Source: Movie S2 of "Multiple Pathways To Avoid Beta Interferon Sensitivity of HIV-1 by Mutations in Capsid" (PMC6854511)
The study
The authors ask how changes in the HIV-1 capsid protein (CA) affect sensitivity to type I interferon. They use live imaging to time early events of infection in Jurkat T cells for viruses with wild-type or mutant CA.

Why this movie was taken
It is an example of a single tracked particle, apparently with wild-type CA; the virus and whether interferon was added are not labelled. VSV-G-pseudotyped particles carry tdTomato-Vpr (red, used to track the particle) and iGFP (green, a fluid-phase GFP cut free from Gag in the virion, part of it enclosed in the core; its intensity reports whether the particle's compartments still hold their contents). Right: deconvolved, z-projected fluorescence over bright-field cells, with a cyan circle on the tracked particle and a clock (0 to 1 h 37 min, 20 frames, about 5 min apart). Bottom left: particle crops (mixed, iGFP, tdTomato-Vpr). Top left: mean particle intensity; the axis says hours, but the clock indicates minutes. No scale bar.

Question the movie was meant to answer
How do the green and red signals of this particle change over time, and when?

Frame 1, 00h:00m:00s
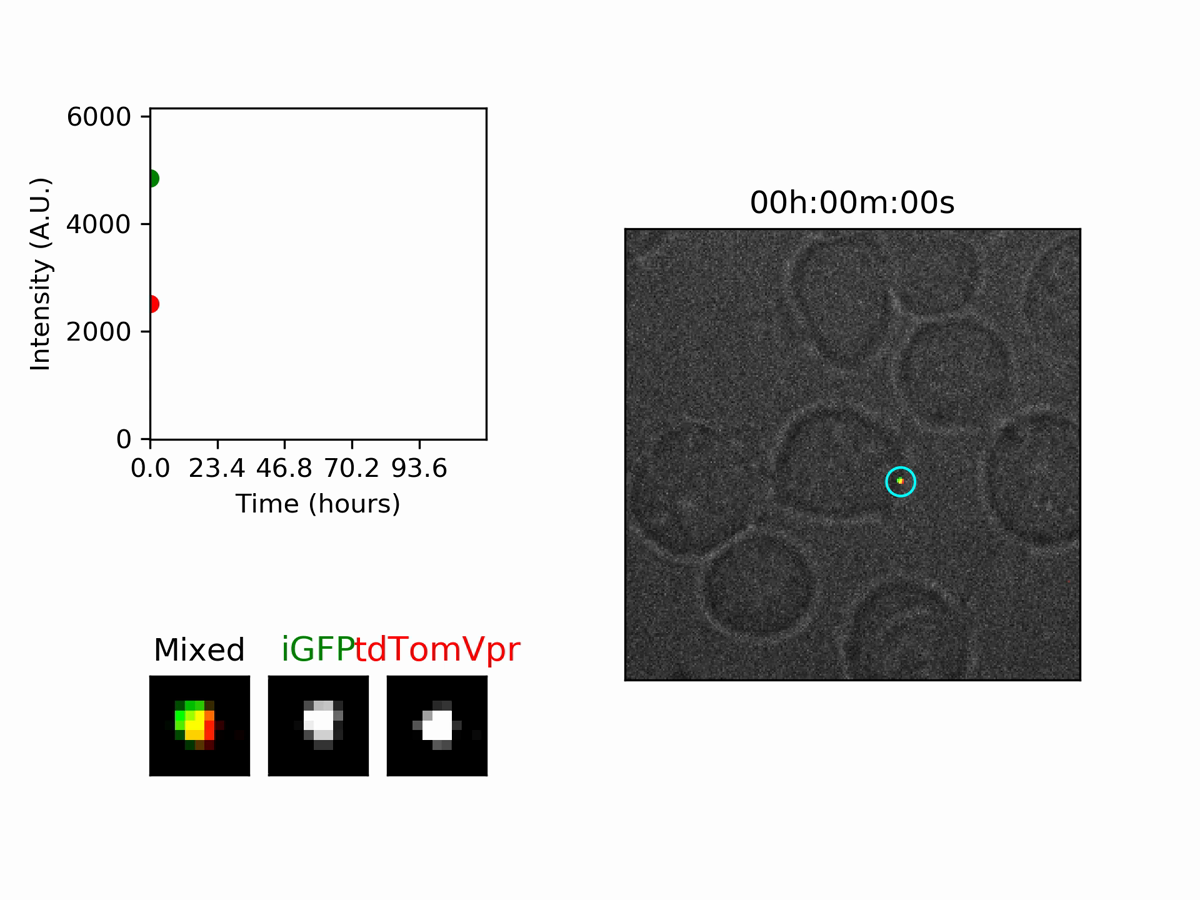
A single HIV-1 particle sits at the margin of a Jurkat T cell, still carrying both of its labels. Inside its envelope, a conical shell of CA encloses the RNA genome and reverse transcriptase. VSV-G on the envelope normally binds LDL-receptor family proteins, the cell endocytoses the virion, and endosomal acid triggers membrane fusion that delivers the core to the cytosol.

Free GFP, cut from Gag during maturation, occupies two compartments: most lies between membrane and capsid, and a smaller share is trapped within the core. In other work with this reporter, fusion releases the first pool in a sharp partial drop, and loss of capsid integrity releases the remainder [PMC5977268]. tdTomato-Vpr associates with the core and should keep the particle traceable at first, although in other cell types fluorescent Vpr leaves fused cores over minutes to about an hour [PMC4625717]. The timing of these steps, which CA changes might alter, can then be read separately.

Here iGFP starts near 4,850 units and tdTomato-Vpr near 2,500, in overlapping spots; their slight offset may be particle motion or channel misregistration. The strong iGFP fits a mature virion that has not fused, though one time point gives no baseline to prove it. The projection cannot distinguish a particle bound at the surface from one in a peripheral endosome.

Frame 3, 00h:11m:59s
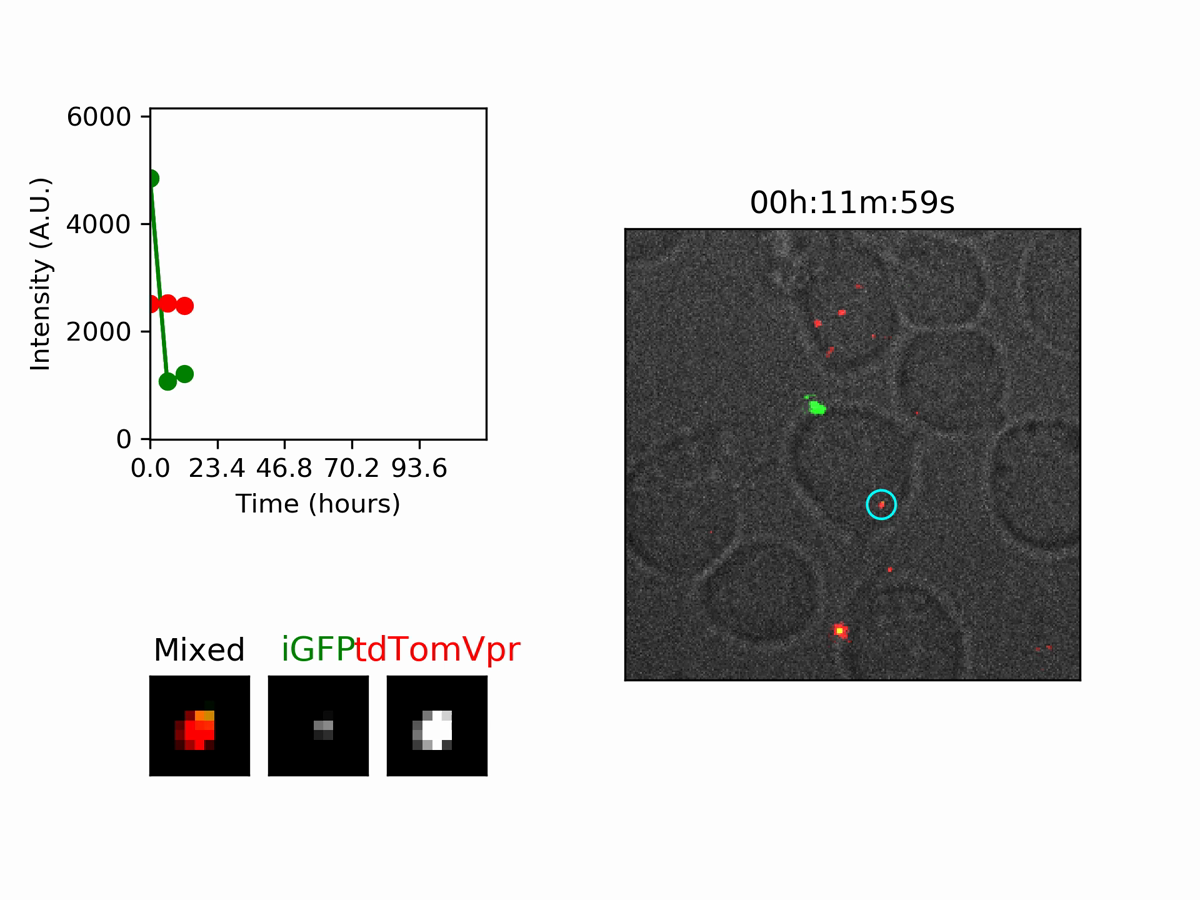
The virion has probably fused with an endosomal membrane within the first six minutes, opening the space between envelope and capsid to the cytosol so that its free GFP diffuses away. iGFP falls from about 4,850 to 1,070 by 6 min, then stays near 1,200 at 12 min, a rise too small to call an event. tdTomato-Vpr holds near 2,500, which argues against focus loss or tracking of a different particle.

About a quarter of the iGFP signal remains, as expected if an intact capsid still holds the core pool. That supports the earlier reading of an unfused virion at time zero. Without a known background level, though, part of this remainder may not be GFP, and fusion and capsid opening could both fall within one interval. Endosomal acid can also dim GFP while sparing a red core label: in other retrovirus entry, a pH-sensitive GFP on the virion faded abruptly in endosomes and rarely recovered [PMC3024281]. A plateau alone could not separate the two, because an unfused virion held in acid would stay dim as well.

The particle now lies within the projected cell outline, consistent with uptake, though depth is unresolved.

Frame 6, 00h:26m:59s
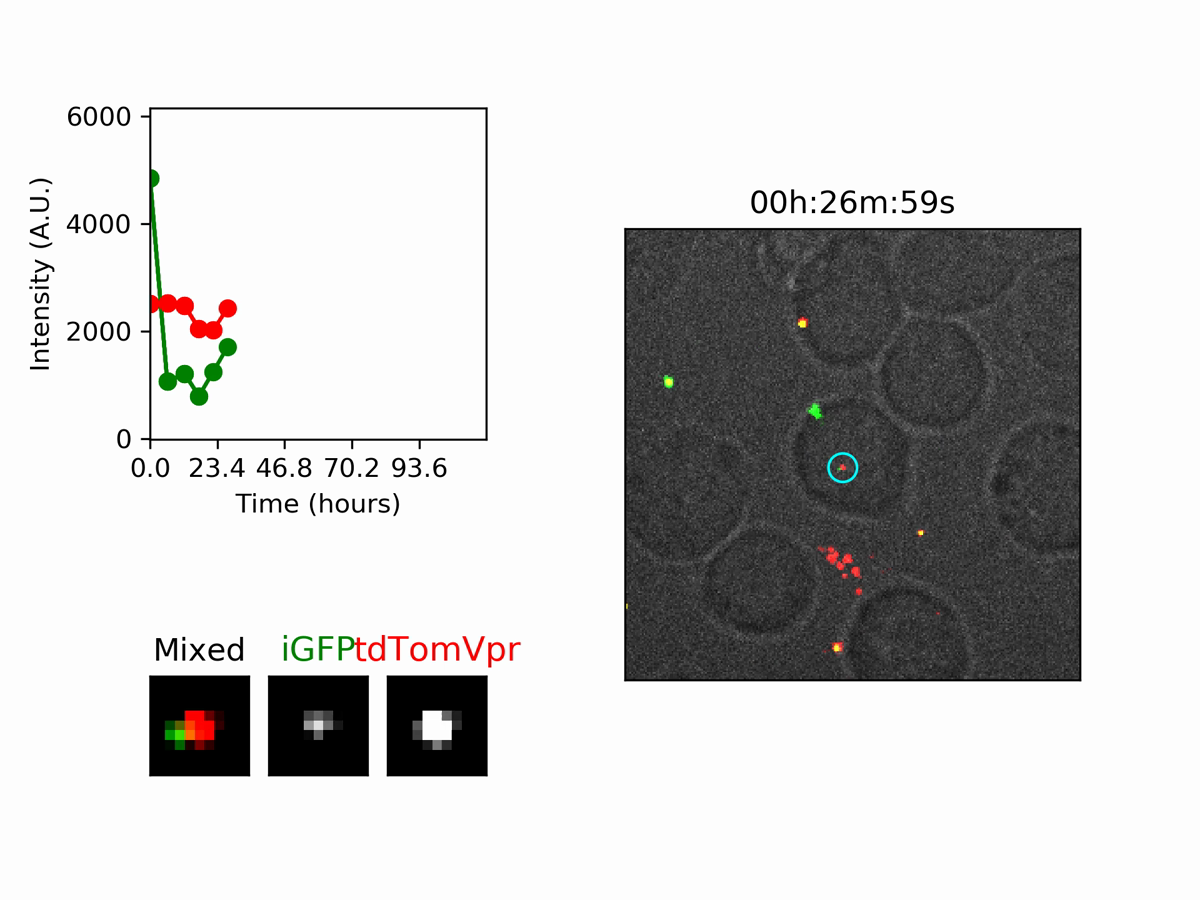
The capsid has probably stayed closed, keeping its core pool of GFP: between 12 and 27 min the particle shows no second, lasting loss of iGFP. iGFP dips to about 800 at 17 min, then climbs to 1,250 and 1,700, and GFP that had leaked into the cytosol could not return. The dip is therefore not capsid opening.

tdTomato-Vpr dips to about 2,000 and recovers to 2,400, and its spot brightens at least 1.6-fold between 17 and 27 min, so changing depth or focus can explain much of both fluctuations. iGFP still gains more than Vpr, so partial relief of acid quenching remains possible but is not required. Signal from elsewhere could also contribute, given the offset iGFP spot. Fusion is still the better reading of the early fall, though a remainder that fluctuates this much does not prove a sealed core.

The particle moves inward across the projected cell, mostly after 22 min. Microtubule transport could do this, but the iGFP-bright clump at the cell edge shifts the same way, so the cell may simply be rolling.

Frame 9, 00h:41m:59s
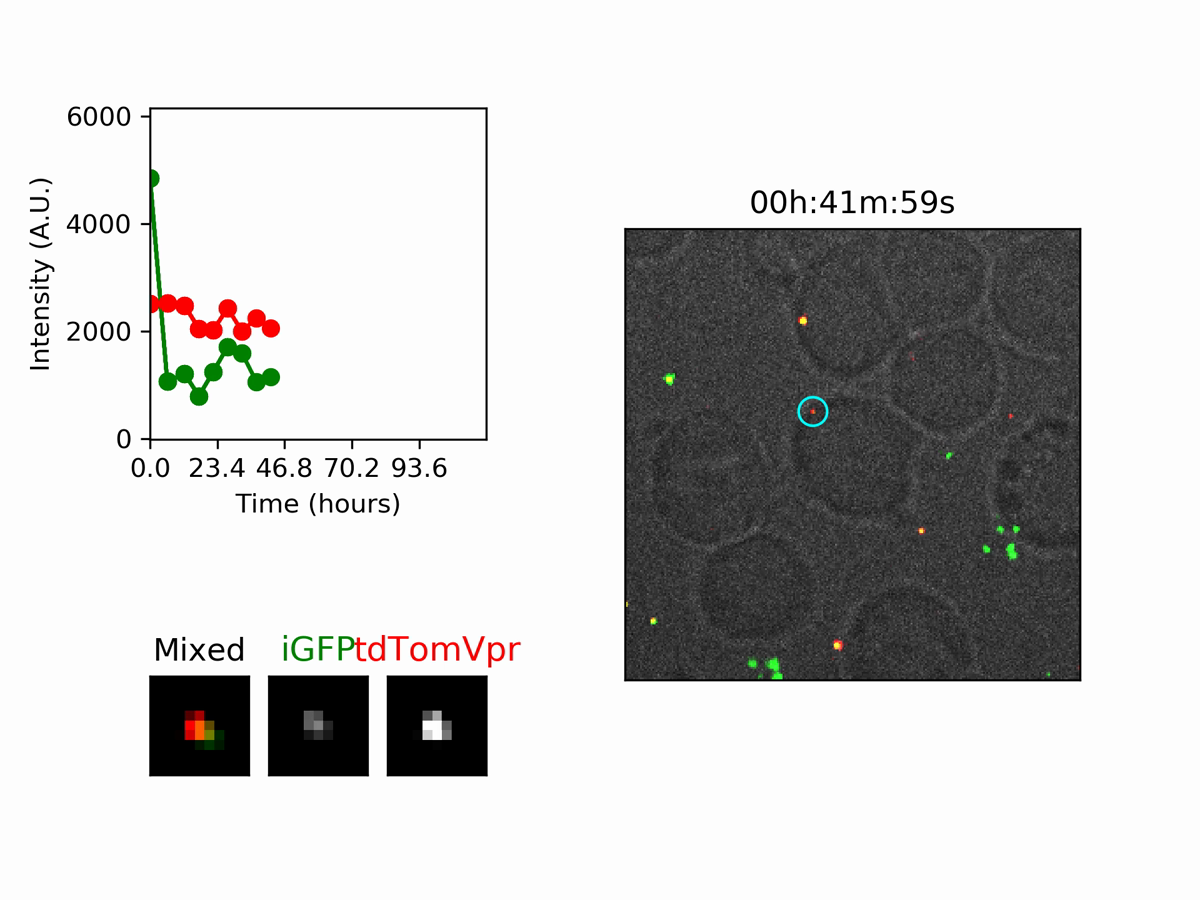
The capsid probably remains closed. iGFP slips from about 1,700 to 1,600 and then drops to 1,050 between 32 and 37 min, but this only returns it to the level seen at 6-12 min, and it reads 1,150 at 42 min. That makes the earlier rise a passing fluctuation and weakens the case for steady recovery from acid quenching. Fusion with retention of a core pool fits better, although the background level is still unknown. tdTomato-Vpr stays between 2,000 and 2,400, so the core remains traceable.

The particle keeps shifting within the cell's projected outline, reaching one edge, returning toward the interior, then appearing at another edge. Back-and-forth microtubule transport could do this, as could cell rolling, and the clump I used as a sign of rolling has gone, so it is not a dependable landmark. The iGFP offset switches sides, favouring motion between exposures over fixed channel misregistration.

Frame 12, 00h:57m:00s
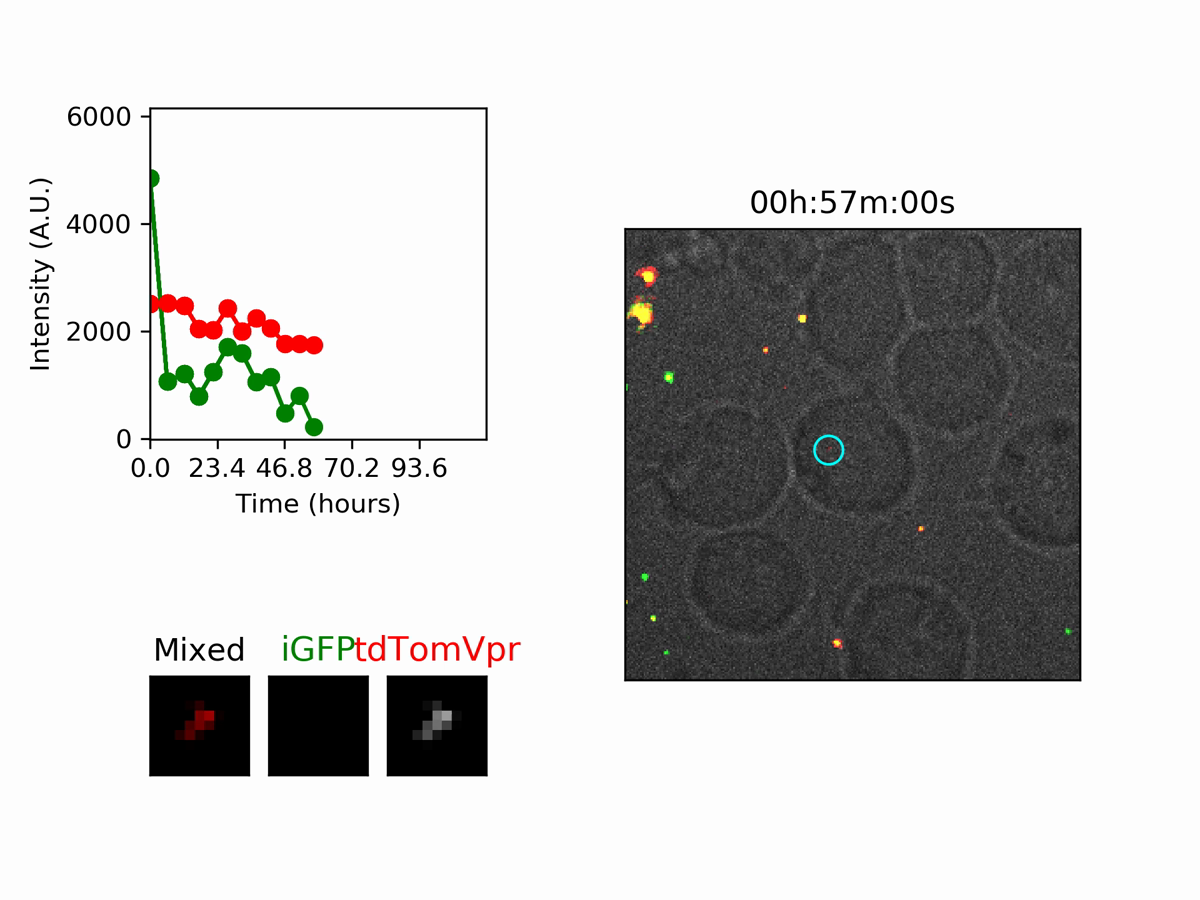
The capsid has probably lost its integrity, letting the trapped core pool of GFP escape into the cytosol. iGFP drops from about 1,150 to 480 between 42 and 47 min, partly rebounds to 800 at 52 min, then falls to about 220 at 57 min, where its crop is empty. Because escaped GFP cannot return, the rebound makes 52-57 min the likelier time of final release, unless noise caused it. One low point does not yet prove lasting loss.

This low value also suggests that the earlier signal near 1,100 was mostly real GFP rather than background, which supports fusion with a retained core pool. tdTomato-Vpr slips only from about 2,050 to 1,750 in the plotted mean, but its spot loses more than half its brightness at 47 min, partly recovers at 52 min and fades again at 57 min. Since Vpr dips and rebounds with iGFP, changing focus may explain the low point at 47 min and can contribute at 57 min. The Vpr spot is about equally bright at 47 and 57 min, however, while iGFP halves again, which favours real loss of GFP. Some Vpr-bearing material clearly remains.

The particle moves from the cell margin over its interior by 57 min, but this projection cannot show whether it has reached the nucleus.

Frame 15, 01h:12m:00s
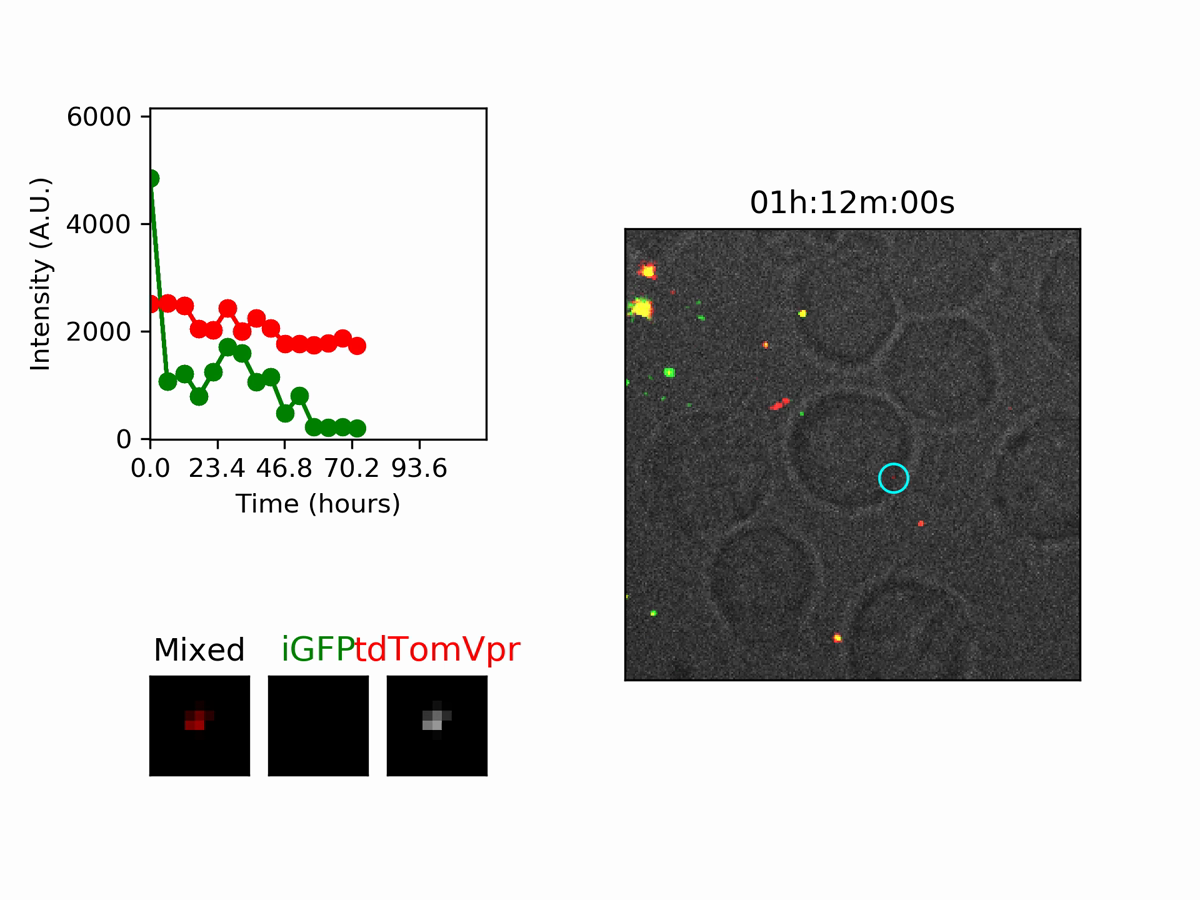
The capsid has most likely opened for good, and its GFP does not return. iGFP stays at 200-220 from 57 to 72 min with an empty crop, which makes the low point at 57 min a lasting loss. Final release therefore fits best at 52-57 min, though partial leakage from 42 min remains possible. If this floor is background, the 6-12 min plateau held about one fifth of the original iGFP, a plausible core pool.

The tdTomato-Vpr spot recovers at 67 min to nearly its 42 min brightness while iGFP stays on the floor, so defocus cannot account for the missing GFP. The spot is faint again at 72 min, although its plotted mean moves only between 1,730 and 1,880, so that mean probably includes a large background. Bleaching is harder to dismiss: some stationary double-labelled particles outside the cells keep their iGFP, but one dimmer particle gradually loses it between 57 and 72 min. The tracked particle's fall from 800 to 220 within 5 min is much steeper than that fading. Lasting acid quenching or degradation in a lysosome could still spare tdTomato.

The particle shifts between edges of the projected cell by about half a cell width or more per interval, so it shows no sign of stable anchoring, unless the cell is rolling. Such jumps also make its identity less certain.

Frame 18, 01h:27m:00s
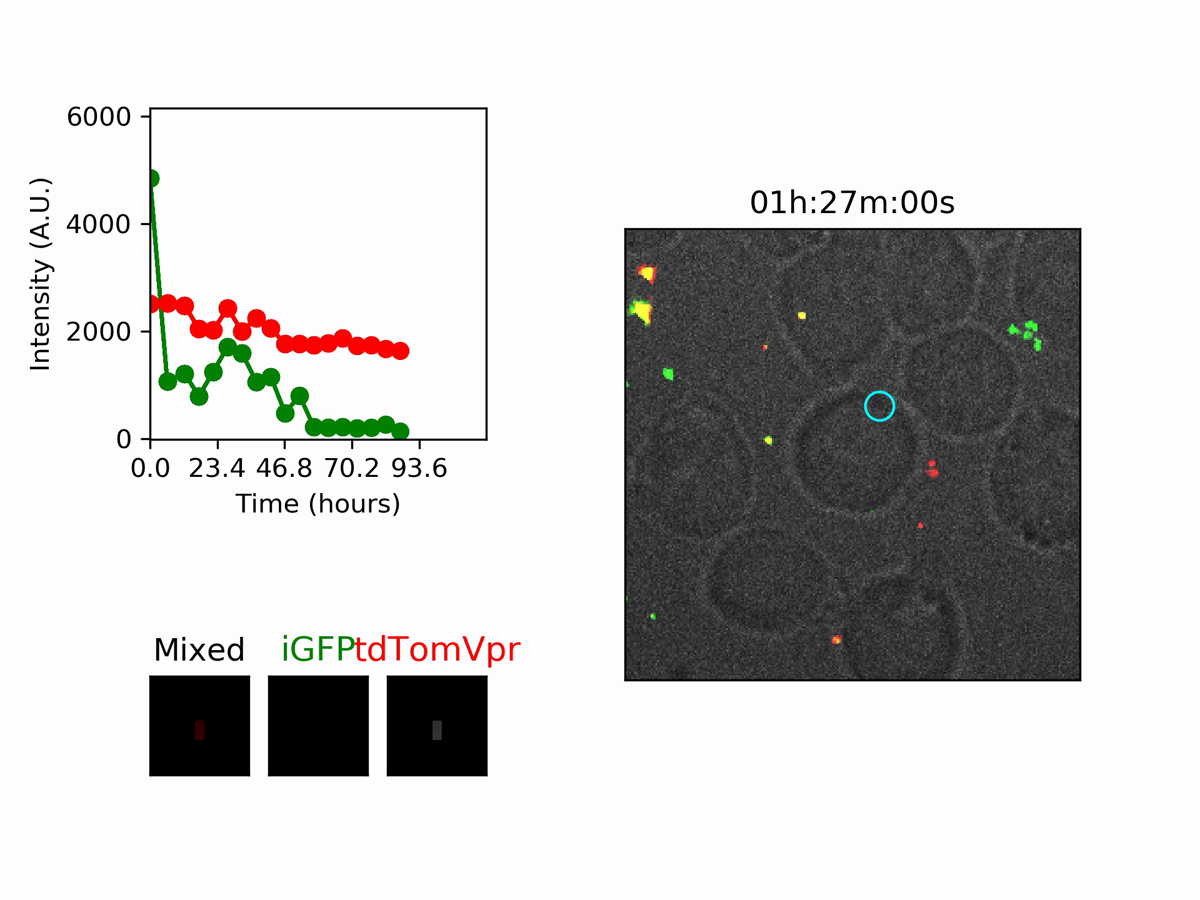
The opened core's Vpr signal is fading, by shedding, bleaching or both. iGFP stays on its floor (about 140-270), so no GFP-holding compartment remains detectable. tdTomato-Vpr slips only from about 1,730 to 1,640 in the plotted mean, yet its spot shrinks and dims from 1 h 17 to 1 h 27 min to a faint remnant. Most of the plotted Vpr must therefore be background, and the track's identity now rests on very little signal.

In other cell types, fluorescent Vpr leaves cores gradually after fusion [PMC4625717], and breakup of the complex after capsid opening could also release it. But two stationary particles in cell-free areas have lost nearly all their tdTomato-Vpr by now while keeping bright iGFP, so tdTomato bleaching, or Vpr loss unrelated to capsid opening, could explain the fading here. Defocus and lysosomal degradation are also still possible.

Neighbouring particles give a mixed answer for iGFP: the brighter ones keep it, while two dim ones outside the cells have largely lost it. Bleaching can therefore erase weak iGFP over tens of minutes, although it does not explain this particle's abrupt drop. The particle moves along the cell's projected rim, then stays near one place between 1 h 22 and 1 h 27 min, too briefly to show anchoring or nuclear docking.

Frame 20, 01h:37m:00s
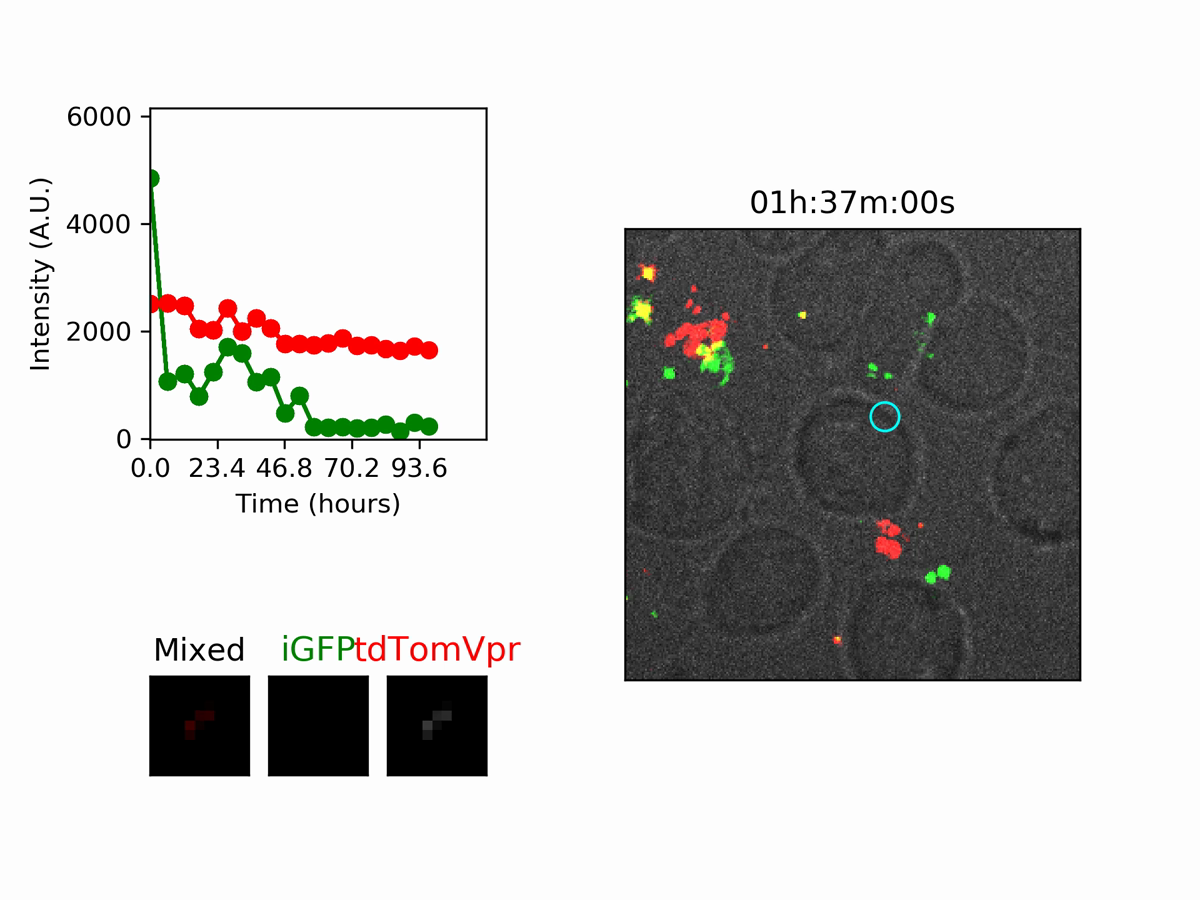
The opened core probably still carries a little Vpr, and its GFP has not returned. tdTomato-Vpr re-forms a compact, brighter spot at 1 h 32 min before becoming faint and broken up again at 1 h 37 min, while its mean changes only between about 1,640 and 1,720. The fading at 1 h 27 min was therefore at least partly reversible, as changing depth or motion would make it. The swings lie on a real decline, however: the final Vpr spot has less than a tenth of its starting brightness. Vpr shedding fits, but so does bleaching, because two stationary particles outside the cells have also lost their Vpr signal.

iGFP stays at about 230-300 with an empty crop, so the floor has lasted 40 min. The best reading is fusion within the first 6 min and final capsid opening at 52-57 min, a lag of roughly 46-57 min, with partial leakage possible from 42 min. Lysosomal loss of GFP is still not excluded.

The particle stays by the same side of the cell, shifting along its rim and back. These smaller movements could reflect confinement, but show no nuclear entry, and whether this core goes on to infect is not shown.

